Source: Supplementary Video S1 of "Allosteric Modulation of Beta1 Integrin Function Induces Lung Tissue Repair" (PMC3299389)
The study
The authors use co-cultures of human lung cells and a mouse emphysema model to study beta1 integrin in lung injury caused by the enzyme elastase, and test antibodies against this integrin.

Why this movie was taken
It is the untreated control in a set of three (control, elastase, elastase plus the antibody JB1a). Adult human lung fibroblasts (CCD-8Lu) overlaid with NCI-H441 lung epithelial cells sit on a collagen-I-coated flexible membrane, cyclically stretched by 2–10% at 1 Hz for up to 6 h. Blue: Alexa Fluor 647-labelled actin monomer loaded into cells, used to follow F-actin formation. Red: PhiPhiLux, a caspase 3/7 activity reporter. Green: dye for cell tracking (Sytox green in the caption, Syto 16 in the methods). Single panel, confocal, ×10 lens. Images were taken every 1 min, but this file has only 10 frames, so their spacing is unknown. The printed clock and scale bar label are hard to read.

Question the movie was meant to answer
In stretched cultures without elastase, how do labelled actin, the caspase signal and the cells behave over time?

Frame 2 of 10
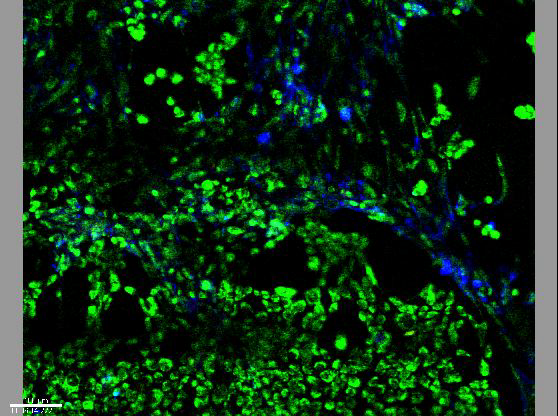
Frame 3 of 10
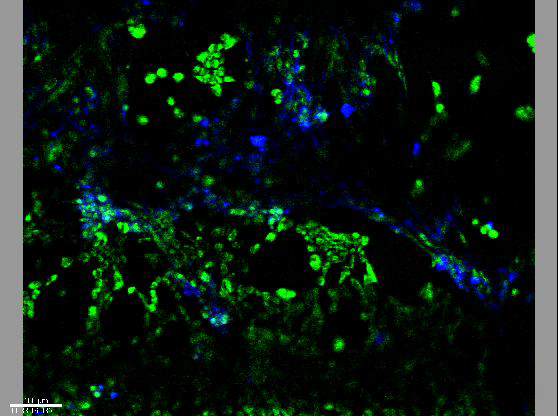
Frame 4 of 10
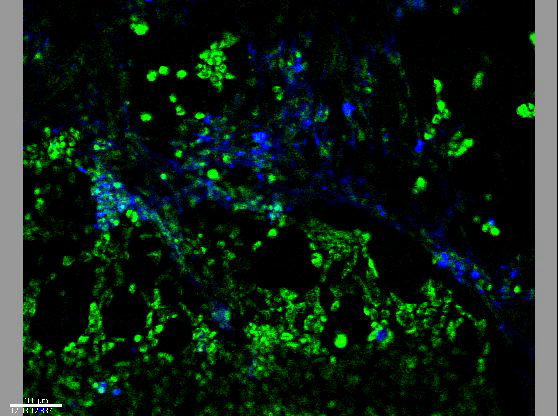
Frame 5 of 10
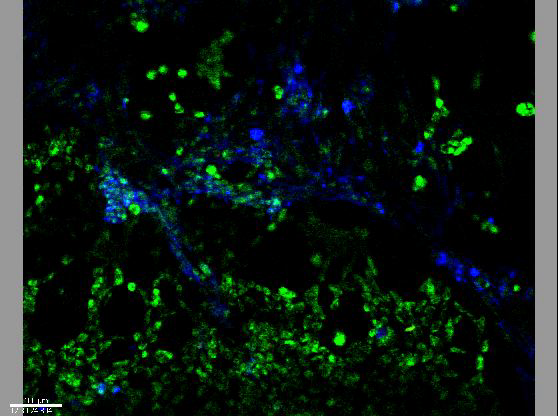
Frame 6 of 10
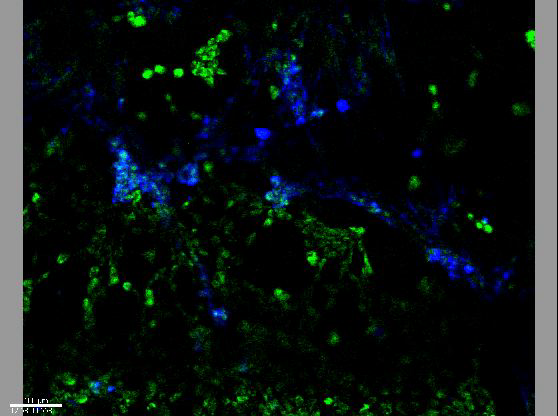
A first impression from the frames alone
Loss is regional: middle and upper tissue thins to islands while the lower sheet keeps its neighbours. Seen: the dense middle sheet and the fan-shaped central island that joined the curved strand to the lower sheet are not resolved in frames 8-10, while the lower sheet fades and returns with the same openings. Inference: tissue pulled by the actin-rich network gives way, while a region less connected to it stays attached. Regional differences in strain, collagen coating or cell density are alternatives. A field mean over this view would mix two opposite outcomes.

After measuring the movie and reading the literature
Middle cell sheet thins, lower sheet stays
In one untreated, stretched lung-cell culture the middle sheet becomes sparse while the lower sheet stays dense, even in frames matched for the dark focus stripes that cross every picture, but whether the central fan is lost and what causes the thinning cannot be read from this film.

This is one field of one control culture. There is no z-stack, and when trends over all ten frames are compared directly, 0 of 6 regional contrasts are significant. The regional difference rests on matched frames.

Matching is needed because of a strong artefact. Dark horizontal stripes cross the full width in 3 of 3 movies, recur about every 190 rows and change position between frames. The culture was imaged while stretched at 1 Hz. I infer that the membrane rises and falls through focus during each scan. Stretched silicone membranes are known to shift in height. This explains the lower sheet that 'fades and returns'.

With similar stripe positions, the middle sheet loses cover in 5 of 5 frame pairs, for example 0.31 to 0.12 between frames 1 and 9. The bottom of the lower sheet keeps its cover in 5 of 5, and its upper part in 4 of 5; the exception has a stripe lying on it. The result holds at three thresholds, but pairs share frames and are not independent tests. Frames 1, 8 and 9 show it to the eye. The first reader's regional contrast therefore stands as something seen. It is a patchwork: the left part of the middle rows is also largely kept. Isolated cells on the right dim as well in 4 of 5 pairs, usually less than the middle sheet, so slow focus drift may contribute.

The fan cannot be decided. It vanishes in frame 5 and returns in frame 6, so absence alone is no proof, and a tip cell and faint outline are still present at the end. Yet several matched pairs show a real-looking fall, and two ways of estimating stripe phase disagree for its last frames.

The cause is untested. If the actin-rich network pulled the sheet apart, blue-rich tissue should lose more green. In this movie it does weakly, and depending on tile size; in the elastase movie the link is not significant and in the JB1a movie it is absent. Uneven coating, density, strain or lifting out of plane would serve as well.

Figure 12 of the paper prints frames of this movie with both stripes and sparse middle visible, while the passages I read treat it as baseline. Stretch-induced detachment of lung epithelium is known (PMC3929719), as is contraction-driven detachment. What remains new is small: this control is not a stable baseline, and single frames of these movies should not be compared without matching stripe position.

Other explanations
1) Traction by the actin-labelled network (first reader). No force or contact measurement exists. For: early blue against green retained, rho -0.42, p 0.013, in tiles of this movie; within rows -0.18, -0.24, -0.23 with circular-shift p 0.114, <0.02, 0.011. Against: size-dependent, confounded with position; elastase p 0.12-0.18; JB1a none (p 0.18-0.69). So 1 of 3 movies gives weak support. About 0.13.
2) Slow focus drift or tilt, the middle sheet intact out of plane. For: stripes, fan returning in frame 6, right-hand cells dimming. Against: resolved cells and strands in the same rows; left island kept in those rows. Not excluded without z. About 0.2.
3) Bleaching or dye loss. Against: lower-bottom cover unchanged in 5 of 5 matched pairs. About 0.04.
4) Local differences in coating, density or strain: possible causes of the best explanation, not separable here.

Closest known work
Nearest: PMC3929719 (opened, passages): stretch-induced detachment of A549 alveolar cells linked to F-actin and stiffness; here mixed fibroblast-epithelial culture, one live field, uneven loss. PMC6398478 (opened, passages): MDCK monolayers detach by their own contraction, prevented by blebbistatin; no stretch or fibroblasts. PMC13370384 (opened, passages; preprint): lower contractility reduces contact rupture in stretched MDCK islands. PMC4605784 (opened, passages): stretched silicone membranes shift in height and need refocusing; same cause as I infer for the stripes. PMC8514103 (abstract only): RAS-driven monolayer retraction. Left as new: only that the control in this dataset thins unevenly in one field, with a scan-locked stripe artefact; the mechanism is not new or shown.

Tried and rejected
First stripe model was ill-determined, giving almost one phase to all frames, and is not used. The circle fit is uncertain: left and right halves disagree in frames 1-2, and it disagrees with directly read dark rows, notably for the fan; I had leaned on it to say that the fan was always in poor phase late, and withdraw that. I also withdraw that only the bottom 64 rows are kept: matched frames show the upper part of the lower sheet kept in 4 of 5 pairs. Hole-area tracking failed. Early blue versus loss weakened after row control. The clock is partly legible, from 11-something to 14:47, so no hourly rates. Exact duplicates: frames 8-9 of f2 and 1-2 of f3, handled; none here. Searches gave no direct match.

